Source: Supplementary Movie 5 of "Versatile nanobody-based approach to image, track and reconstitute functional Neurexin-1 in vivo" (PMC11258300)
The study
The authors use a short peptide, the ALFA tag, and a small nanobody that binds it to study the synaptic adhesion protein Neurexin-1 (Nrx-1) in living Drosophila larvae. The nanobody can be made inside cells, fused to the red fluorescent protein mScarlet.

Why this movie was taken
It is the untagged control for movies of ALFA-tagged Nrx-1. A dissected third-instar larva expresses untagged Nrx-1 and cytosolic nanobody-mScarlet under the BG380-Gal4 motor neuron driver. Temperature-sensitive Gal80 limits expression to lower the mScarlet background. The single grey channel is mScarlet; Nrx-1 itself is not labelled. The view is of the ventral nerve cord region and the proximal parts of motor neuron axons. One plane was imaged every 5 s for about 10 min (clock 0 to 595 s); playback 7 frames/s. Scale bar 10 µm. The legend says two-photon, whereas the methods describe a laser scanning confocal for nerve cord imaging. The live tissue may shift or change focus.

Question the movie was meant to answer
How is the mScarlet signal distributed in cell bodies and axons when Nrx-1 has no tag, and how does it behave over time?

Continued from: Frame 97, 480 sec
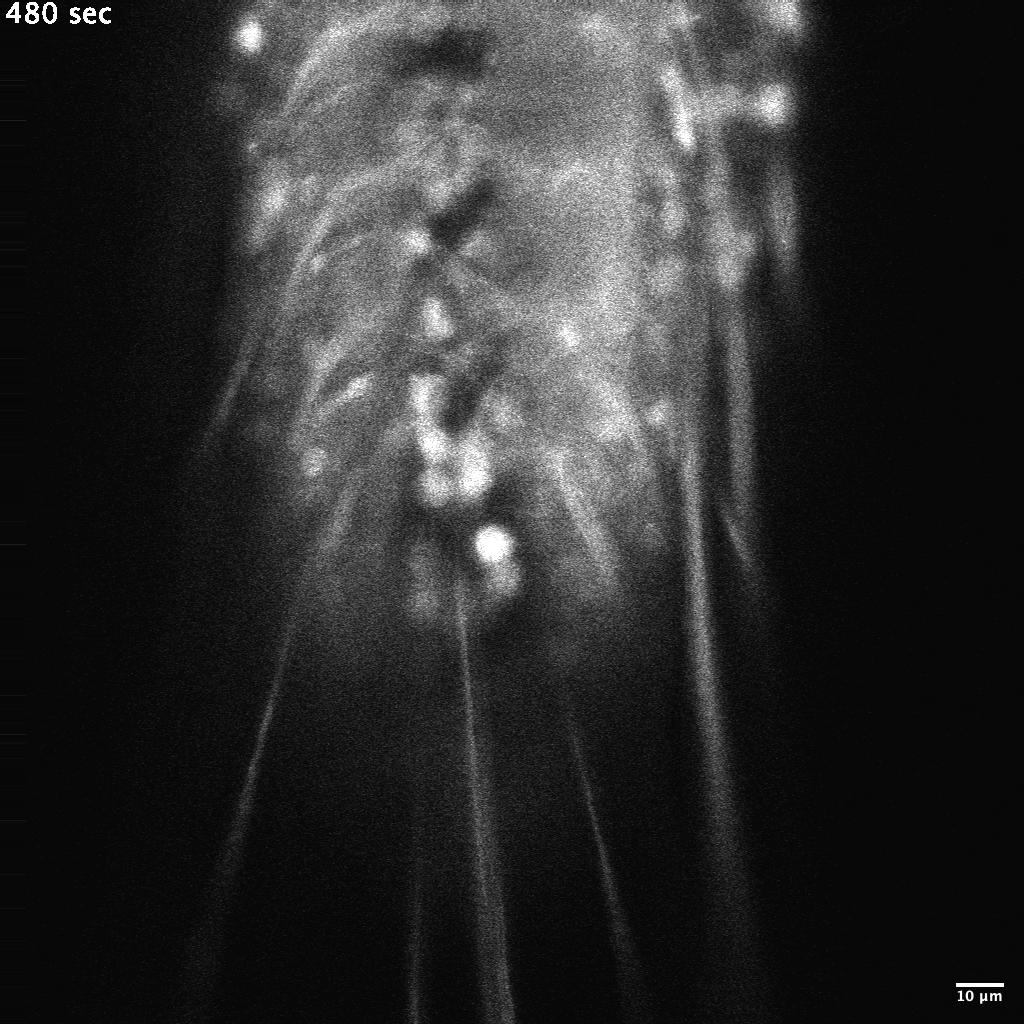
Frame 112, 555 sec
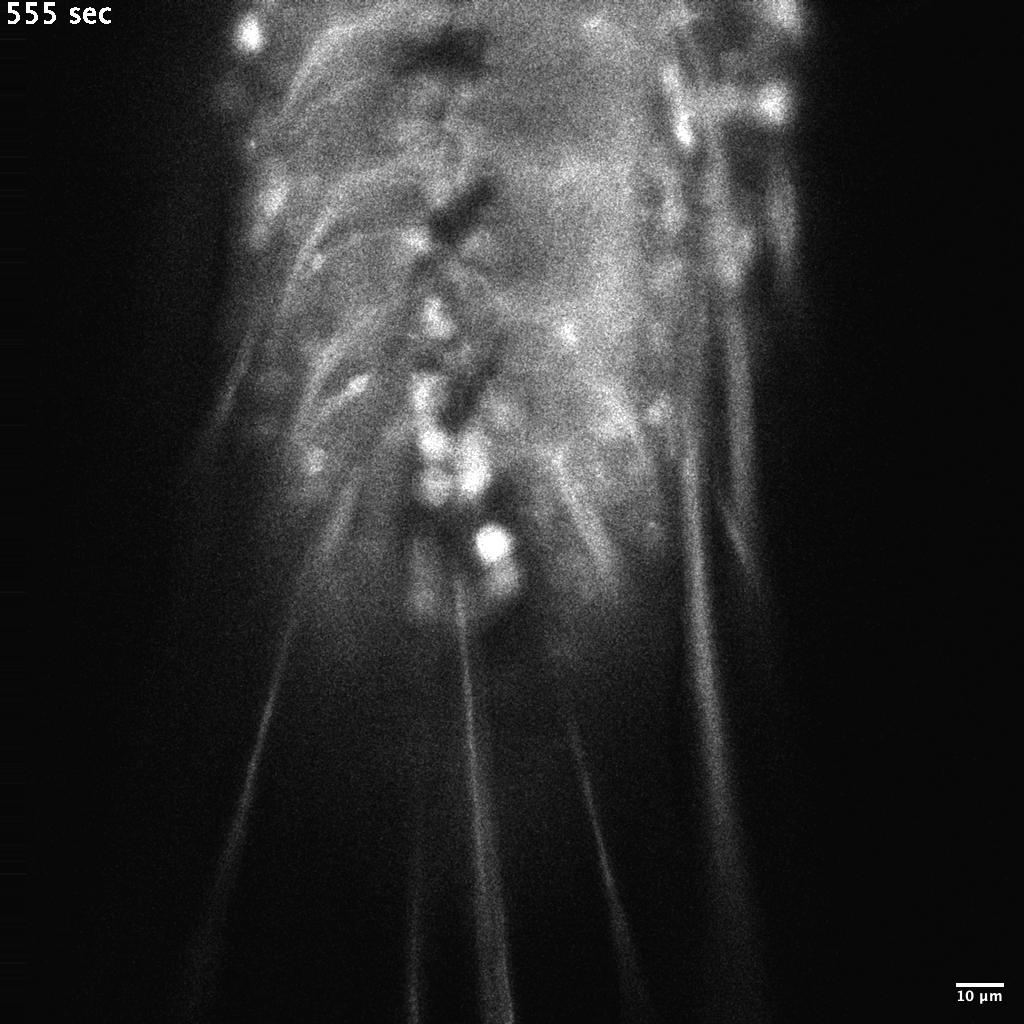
The motor neurons change little over these 75 s: the posterior somata stay filled at similar relative brightness, and no punctum can be followed independently along the axons in either direction. The persistent spot in the right neuropil remains beside the same structures, shifting by well under 1 µm along with nearby somata, and the neurites on both sides hold their contrast. The two specks at the lateral edges of the cord remain distinct and fixed in place, again unlike running carriers.

After more than nine minutes, the probe still behaves as an untethered cytosolic pool. This does not mean that axonal transport has stopped: untagged Nrx-1 is probably still being carried, but the nanobody cannot report it. Nothing here independently marks moving cargo, so this movie alone cannot show that transport is intact in this larva. Its value lies in comparison with ALFA-tagged Nrx-1, where tracked puncta would be hard to attribute to the probe alone.

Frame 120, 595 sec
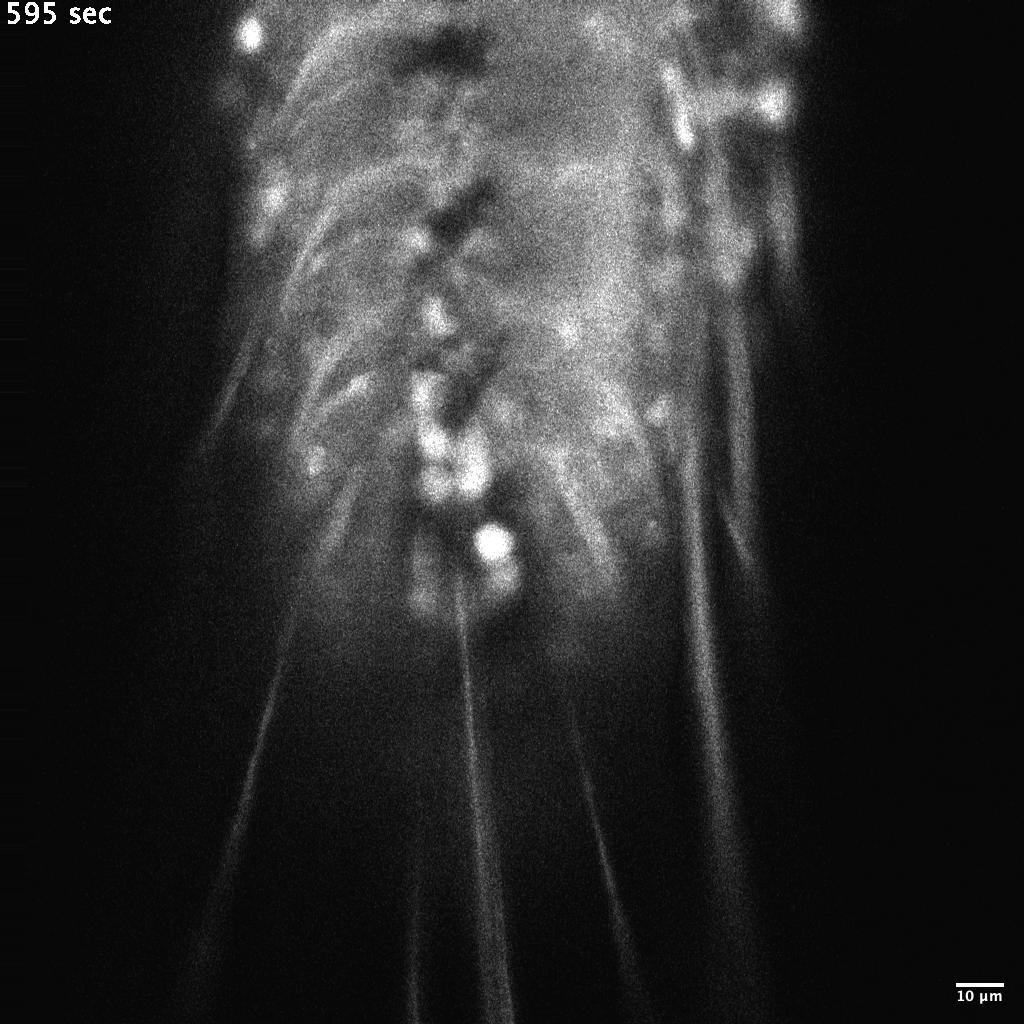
The motor neurons end the recording with the probe distributed much as before: the posterior somata stay filled, and no punctum can be followed independently outward or back along the axons. In the last 40 s the right neuropil spot and the left lateral processes stay the same in place and contrast, and the two specks at the cord's lateral edges remain where they appeared.

Over the full ten minutes, untagged Nrx-1 gives the nanobody no visible ride on moving carriers. The few stationary specks, in somata, at the cord edge and once in an axon bundle, show that brightness alone is not evidence of cargo; movement independent of the tissue is the better criterion in the ALFA-tagged larvae. Their scarcity matters as well: with the same driver, somata in the tagged companion movie are packed with bright puncta. The even fill fits freely diffusing probe but does not measure its mobility, which would need something like photobleaching recovery, and very dim or brief carriers could escape sampling every 5 s.

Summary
Motor neurons make Nrx-1 in the cell body and must send it along axonal microtubules to distant terminals. Here the larva expresses transgenic Nrx-1 without the ALFA tag, so nanobody-mScarlet has no intended partner. At 0 s the probe fills midline somata broadly, without a clear membrane rim or consistently dark nuclei. It also gives hazy neuropil signal and dim, mostly smooth axons.

A few specks are present but do not travel. One in a medial axon bundle and one in the anterior cluster are there from the start and fade by about 150 s. Others in the posterior cluster are distinct from about 80 s and hard to see after 180 s. Two more, at the lateral edges of the cord, sharpen in place between about 400 and 480 s. Most of the large changes fall before about 225 s, fastest from 150 to 200 s: many anterior and right-hand somata fade while the isolated posterior soma brightens and left neurites sharpen. These opposite changes fit a depth shift or tilt better than bleaching or cells exchanging probe. The cord also creeps forward by about 3 µm over the movie. After 225 s the pattern is nearly stable: neurites and the right neuropil spot hold their places and contrast, though several somata dim slowly by about 10%. Brighter stretches in the axon bundles move toward the cord in step, at about 0.01 µm/s, as relaxing nerves would; no punctum moves relative to them. The probe therefore probably remains an untethered cytosolic pool.

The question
With untagged Nrx-1, nanobody-mScarlet fills somata strongly and axons weakly and rather evenly. It shows no visible directed movement independent of the tissue over ten minutes. In the study's movie of ALFA-tagged Nrx-1 in axons, by contrast, the brightest carrier advances with pauses at about 0.1 µm/s, and with the present driver tagged somata contain many times more bright puncta than these.

The movie answers clearly for distribution and for bright moving puncta, but only partly for behaviour over time. Focus drift prevents reliable brightness measurements, 5 s sampling and noise could hide faint or fast carriers, and diffusion is not measured. It also cannot show that transport is intact in this larva, or that tagged puncta are Nrx-1, without comparison to the tagged movies.

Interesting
The stationary specks could be probe aggregates or mScarlet in lysosomes, where it resists acid and proteases (PMC10085801). I am confident that they are present and do not travel, but unsure what they are, or whether the late ones at the cord edges came into focus or accumulated probe. Co-imaging a lysosomal marker, with mScarlet alone as a control, and taking short z-stacks would help separate these explanations.

Neighbouring somata differ strongly in brightness, even within one cluster. Motor neurons may differ in driver strength, Gal80 relief or probe turnover, although depth clearly contributes, so confidence is moderate to low. Whole-cord z-stacks with a second, coexpressed fluorescent protein would allow per-cell ratios. This matters because unbound probe sets the background against which tagged cargo must be seen.

Dark gaps recur between midline clusters and look more sharply outlined from about 180 s, as the focal depth changes. They could be glia, unlabelled neurons or midline channels that lack the driver. I am confident that they recur, but their identity is a guess. Glial and pan-neuronal membrane markers, or a dye filling the extracellular space, could distinguish these possibilities.

